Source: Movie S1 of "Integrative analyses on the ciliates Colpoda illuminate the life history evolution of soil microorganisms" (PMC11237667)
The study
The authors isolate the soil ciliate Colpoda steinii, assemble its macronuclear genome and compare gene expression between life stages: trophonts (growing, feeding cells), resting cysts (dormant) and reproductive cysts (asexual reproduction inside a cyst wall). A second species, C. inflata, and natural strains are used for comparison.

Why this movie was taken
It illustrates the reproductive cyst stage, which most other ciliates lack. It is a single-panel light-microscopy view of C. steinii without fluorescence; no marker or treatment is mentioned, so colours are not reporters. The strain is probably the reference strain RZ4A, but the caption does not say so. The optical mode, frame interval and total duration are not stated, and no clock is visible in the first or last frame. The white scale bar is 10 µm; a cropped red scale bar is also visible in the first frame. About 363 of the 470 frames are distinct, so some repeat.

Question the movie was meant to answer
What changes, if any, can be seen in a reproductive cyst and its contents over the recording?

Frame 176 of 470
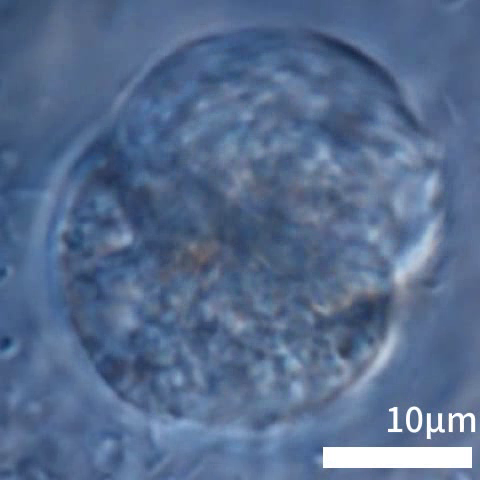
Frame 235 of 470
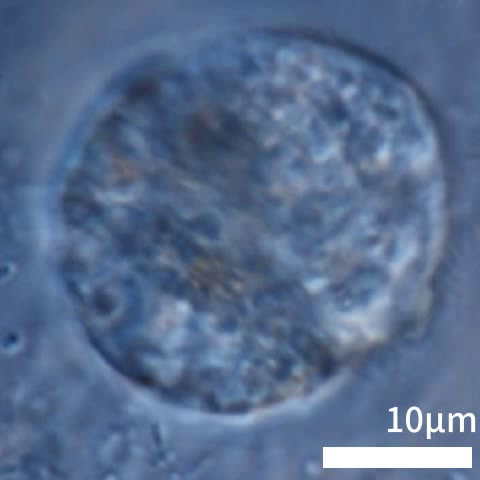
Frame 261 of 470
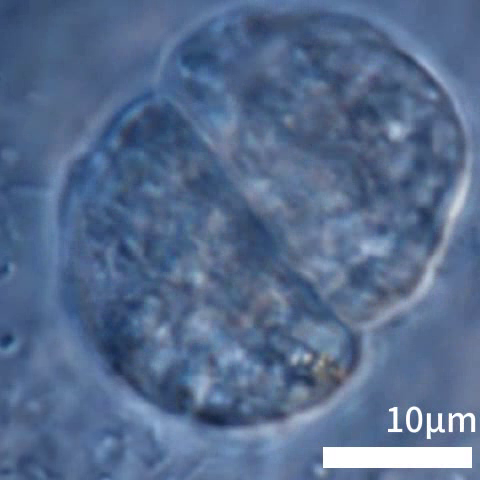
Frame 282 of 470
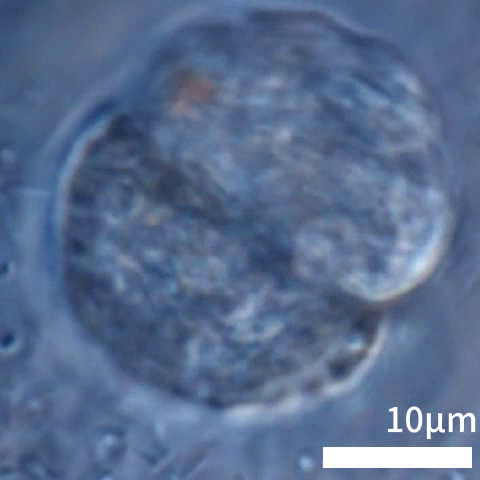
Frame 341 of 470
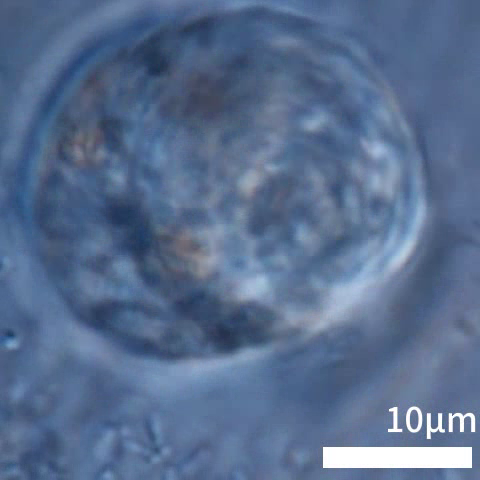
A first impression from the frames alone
The wall may be open or locally altered at the future exit side long before the visible exit. Seen: a stepped, bright, angular edge recurs at the right notch (121–134, 188, 214, 228, 241, 281, 308). At 241 it looks like a square-edged veil beyond the cell. An outer line standing off the cells persists on the left but is not clear round the upper daughter, whose rim follows deep notches at 255–268. The daughter later leaves on this side (348–375). Inference: the veil could be the lip of a softened or opened wall, so release may begin well before frame 351 and need no sudden rupture. This is an alternative to the notes' reading of an intact, pliable wall. A cortical fold or fluid wedge under the wall could look the same.

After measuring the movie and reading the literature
Edge flap is probably the turning daughter cell
In one filmed cyst of a soil ciliate, a bright angular flap comes and goes at the edge where a daughter cell later leaves; it probably belongs to the turning daughter, and the movie does not show that the cyst wall was already open.

The decisive test, wall staining with optical sections, cannot be done on this movie, so whether the wall was open is untested. What can be asked is whether the angular edge behaves like part of the wall or part of the daughter. All of it rests on one cyst.

Colpoda divides inside a thin-walled cyst. Here two daughters turn until the upper one leaves to the right at about frames 350-370. An angular edge is seen at the right notch in four episodes, near 185-196, 234-248, 279-281 and 307-309. The other listed frames show a wedge (121-134), a smooth rim (214) or spikes (228), so four of the first reader's eight frames fit. The flap goes at 249-250, leaving a clean notch with no lip until 272.

The claim that the outer line is missing round the upper daughter is not borne out: at 261-272 a bright outline follows both daughters and both notches. A halo may contribute, so this does not prove an intact wall.

I compared movement of the corner with rotation of each daughter. From 187 to 194 the corner moved 18°, the upper daughter 24° and the lower about 4°. From 235 to 238 the corner and the upper daughter both moved about 5° and the lower about 7° the other way. From 241 to 248 the corner and the upper daughter were still while the lower turned 15°. This favours a feature carried by the upper daughter in two of four episodes; the third could not be measured and the fourth only weakly.

Evidence against this reading: all four episodes overlap one orientation of the daughter (88% of hand-picked frames against 33%, p = 0.02), but only four of six passes through it show the flap. Two automatic scores found no link, though they missed the visible flap. A wall fold pushed by the daughter would move the same way, and at 242-248 the flap looks like a film beyond the rim.

The paper says trophonts emerge "upon bursting". Figs 1 and 3 and the supplement legends show no wall opening. Raised peptidase terms in Fig. 3f are compatible with wall softening but not specific. The nearest opened paper describes vacuole-driven rupture of a C. cucullus resting cyst.

Conclusion: the observation is partly confirmed and early wall opening is not supported. The daughter's own margin is likeliest (about 70%, inferred), then a pushed wall fold (20%). Nothing new is established.

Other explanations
1. Fold of a pliable intact wall, or fluid wedge beneath it, pushed round by the daughter (about 20%). FOR: a granule-free film spans the notch at 242-248; a continuous outline follows both daughters at 261-272. It also fits the motion test. AGAINST: it disappears within one or two frames; the outline could be halo.
2. Lip of an opened or softened wall (about 7%). FOR: right side, where the daughter bulges and leaves at about 350-370; the flap stays still at 241-248; the paper's Fig. 3f lists proteolysis and cysteine-type peptidase activity as up in reproductive cysts, which is compatible but not specific. AGAINST: the corner travels in episode 1; no lip at 250-272; the outline is alike at both notches; deep notches without an obvious bridge occur before 121 (74, 92). An opening out of focus is not excluded.
3. Focus or halo alone (about 3%). FOR: focus changes and bright rims occur. AGAINST: the shape persists over 234-248 and moves in step with one daughter in episode 1.

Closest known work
Nearest: PMC4070682 (opened), Colpoda cucullus RESTING cyst. An excystment vacuole bursts the ectocyst, then the cell stretches a flexible inner membrane until it breaks. Same: genus, flexible layer stretched by a moving cell. Differs: resting cyst, vacuole, sudden rupture.
PMC8891572 (passages opened): review; rotation, then a plug lifts or a small pore of uncertain position forms. Same: rotation before exit. Differs: resting cysts.
PMC13140017 (passages opened): C. aspera two- and four-cell reproductive cysts with bacteria in a surrounding jelly; no wall opening in the passages read.
PMC2873486 (passages opened): Glauconema reproductive cysts with transparent walls; no opening described.
PMC13731103 (not opened, abstract opening only): Vorticella release follows a spatial and temporal pattern; resting cyst.
Left as new: nothing established. Early opening of a reproductive-cyst wall was not found in seven searches of open papers, but this movie does not show it either.

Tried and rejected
Smooth-and-bright area score: no phase link (rho -0.12 to 0.00), but it peaked on empty medium. Contour corner score: no phase link (rho -0.14), but it peaked on debris. Both missed the visible flap, so neither is a valid negative. First corner tracker stopped on an error after episode 1; a second segmentation failed at its threshold, leaving only its texture rotations usable; the third used three thresholds and was checked on overlays. Ray-profile spacing saturated; only rim brightness kept. Specks outside the edge: not tracked, may be bacteria. Double line at 345-350: could be wall or daughter, not used.

